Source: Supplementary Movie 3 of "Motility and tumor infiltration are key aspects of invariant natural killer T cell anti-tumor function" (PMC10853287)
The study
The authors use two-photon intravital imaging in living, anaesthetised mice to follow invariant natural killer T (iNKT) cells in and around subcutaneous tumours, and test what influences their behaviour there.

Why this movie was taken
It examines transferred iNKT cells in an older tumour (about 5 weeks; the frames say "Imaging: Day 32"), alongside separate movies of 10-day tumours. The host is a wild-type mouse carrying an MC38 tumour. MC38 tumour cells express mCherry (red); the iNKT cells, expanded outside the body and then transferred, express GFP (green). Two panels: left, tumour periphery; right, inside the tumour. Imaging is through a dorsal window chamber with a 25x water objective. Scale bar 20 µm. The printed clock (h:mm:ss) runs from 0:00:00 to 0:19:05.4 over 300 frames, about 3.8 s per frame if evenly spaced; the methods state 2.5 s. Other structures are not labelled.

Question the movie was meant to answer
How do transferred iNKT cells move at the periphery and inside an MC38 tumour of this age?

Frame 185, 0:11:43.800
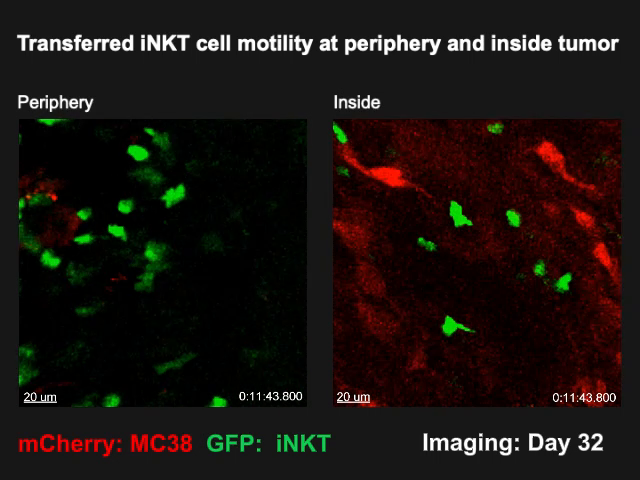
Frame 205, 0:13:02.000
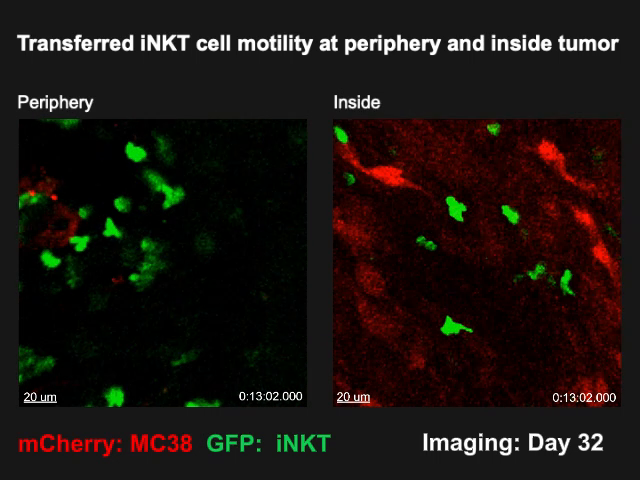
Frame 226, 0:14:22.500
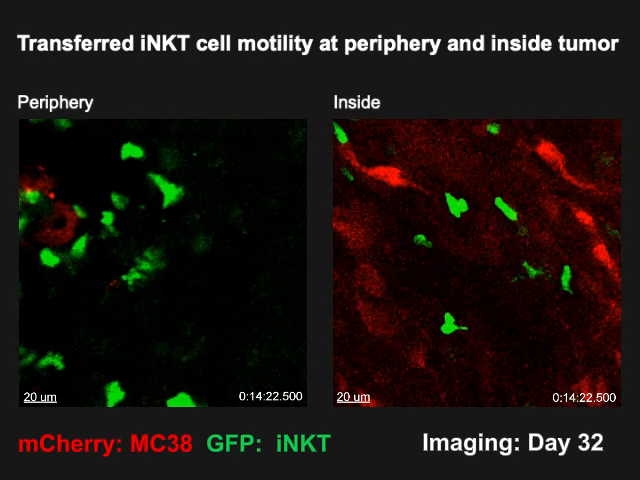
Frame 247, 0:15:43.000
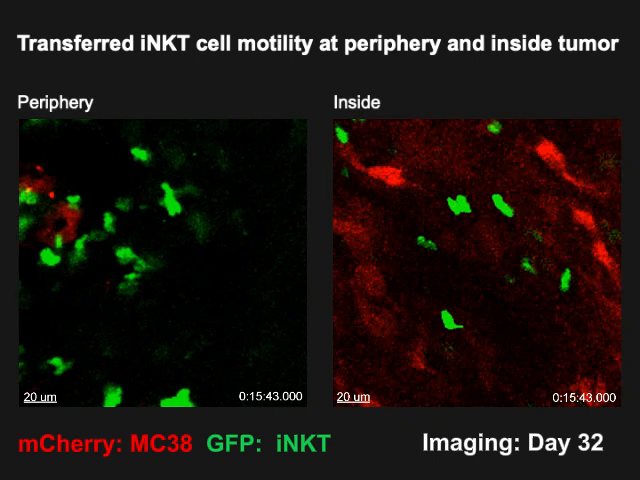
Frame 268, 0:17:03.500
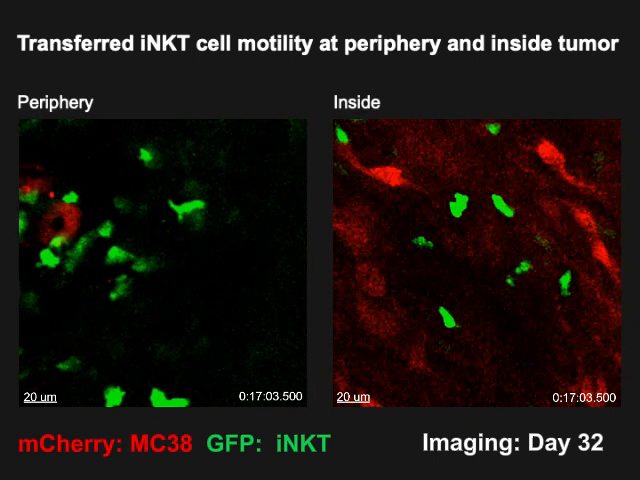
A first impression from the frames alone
The mCherry ring may be something other than an ordinary MC38 cell: a cell-in-cell, a debris-laden phagocyte, or a tumour sleeve around a small lumen. Seen: as the body comes into focus it shows a sharply bounded, smooth, mCherry-free hole of several microns, which stays open for at least six minutes while the outline becomes oval and smooth. The well-filled elongated MC38 cells inside the tumour show no comparable hole. Established: untagged mCherry usually enters the nucleus, so a nearly black centre is not the obvious look of a nucleus in a cytosolic reporter cell, though the construct may exclude it. Inference: the hole could be a vacuole, an engulfed unlabelled cell (entosis or efferocytosis), or a capillary lumen. Each would change why iNKT cells gather there; a CD1d-positive phagocyte or a vessel exit site would be the more interesting cases.

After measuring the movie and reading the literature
A red tumour-edge ring with a dark hole
In one of six movies, one red-labelled body about 25 µm wide at the edge of a mouse tumour shows a sharp, unlabelled round hole about 8.5 µm wide for nearly eight minutes, and the movie cannot tell whether the hole is a nucleus, a vacuole, a swallowed cell or a small channel.

What decides the question could not be tested: one plane, no nuclear, vessel or macrophage label, and no calls left for more measurement. The identity of the hole is therefore open.

The observation itself holds, for one body in one of twelve panels. At the left edge of the periphery panel an mCherry body comes into view as a streak, becomes a C and ends as a smooth oval around a black centre. From frame 180 to 300, about 7.7 minutes, the hole measures 7.6-9.1 µm and the body about 25 µm. No GFP is visible in the hole. Against it: the wall has gaps up to about frame 240, and a flood-fill of the hole leaked in 6 of 9 windows, so closure is firm only late.

The change in outline need not be biology. The ring brightens steadily while a neighbouring bright spot later dims, as expected if the section moves through the tissue.

Is this unlike other MC38 cells? Partly. Two of two evenly lit ovals in the same movie are filled, with centre-to-maximum ratios of 0.95-1.00 against 0.02. They lie in a hazier panel and could be out of focus or be nuclei, so they do not show how this mCherry distributes. No closed ring was found in five other movies, but one MC38 cell in the Vcam1-knockdown panel has a lasting pit of roughly 10 µm, open on one side, which the hole test missed. A dark compartment is rare here, not clearly unique.

My best guess is one large mCherry-bearing cell (65%): a nucleus (35%) slightly ahead of a vacuole or swallowed unlabelled cell (30%). A debris-laden macrophage and a sleeve round a small channel each remain at about 15%. Macrophages do crowd this boundary (Fig. 3a), but nothing identifies this body. The steady diameter fits a tube, and equally a round hole cut near its middle.

iNKT cells touch the ring, yet green coverage at the site was already 0.10 before it appeared, against under 0.04 elsewhere. Attraction is not shown.

The only figure for this experiment, Fig. 1o-r, shows cropped tracks without the ring, and the passages read treat the movie as motility data. The nearest opened paper, PMC9489212, established cell-in-cell tumour structures with labels and electron microscopy that this movie lacks. What remains is a single unexplained body, most likely ordinary.

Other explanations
1. Vacuole or engulfed unlabelled cell (about 30%, inside the single-cell reading). For: hole centre is near background while 2 of 2 comparison bodies are filled. Against: no inner cell, membrane or crescent nucleus is visible; an engulfed mCherry MC38 cell would be red.
2. Debris-laden macrophage (about 15%). For: F4/80 cells form a dense band at the boundary (Fig. 3a) and bright red puncta lie beside the ring. Against: ingested fluorescent protein is usually punctate, the wall is fairly even; no marker in the movie.
3. Tumour sleeve around a small vessel, or several cells around a gap (about 15%). For: hole diameter hardly changes while wall brightness nearly triples, the wall starts as a C, and wall gaps persist to about frame 240. Against: late outline is closed and smooth, no tube seen, no flow marker; a round hole cut near its middle would look the same.
4. Display, compression or chance overlap (about 5%). Against: it lasts 120 frames at large contrast.

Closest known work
Nearest opened: PMC9489212 (passages, truncated): cell-in-cell tumour structures after immunotherapy in B16F10 and breast models; same in that a tumour body under lymphocyte pressure may contain another compartment; different in that inner cells there were shown by dual nuclear label, histology and EM. PMC7563411 (opened, passages): entosis review giving crescent outer nucleus and vacuole around an inner cell as criteria; neither can be tested here. PMC10853287 (source; opened): same movie; does not describe the ring in what was read. PMC3824662 (abstract only): killer cells internalised in vacuoles of tumour cells; here no GFP is in the hole. PMC3216265 and PMC6018425 (abstracts only): two-photon imaging of tumour vessels; this movie has no vessel label. What is left as new: only one unidentified ring-shaped body at an iNKT-rich tumour margin.

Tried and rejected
Rounding up as a cell process: unproven, because brightness and shape change together with the section. iNKT gathering caused by the ring: not shown. Green covers 0.10 of a shell around the site in frames 1-60, 0.20 in 241-300, against 0.035-0.039 elsewhere; cells were dense there before the ring came into view, the shell is cut by the panel edge, and focus drift confounds the rise. The fixed-box centre search before about frame 180, and at frames 191, 197 and 233, locked on to other dark pixels or was poorly centred. Flood-fill area failed in 6 of 9 windows. Hole-test hits in Movies 1 and 6 NTC were put down to gaps by eye, without a separate measurement.

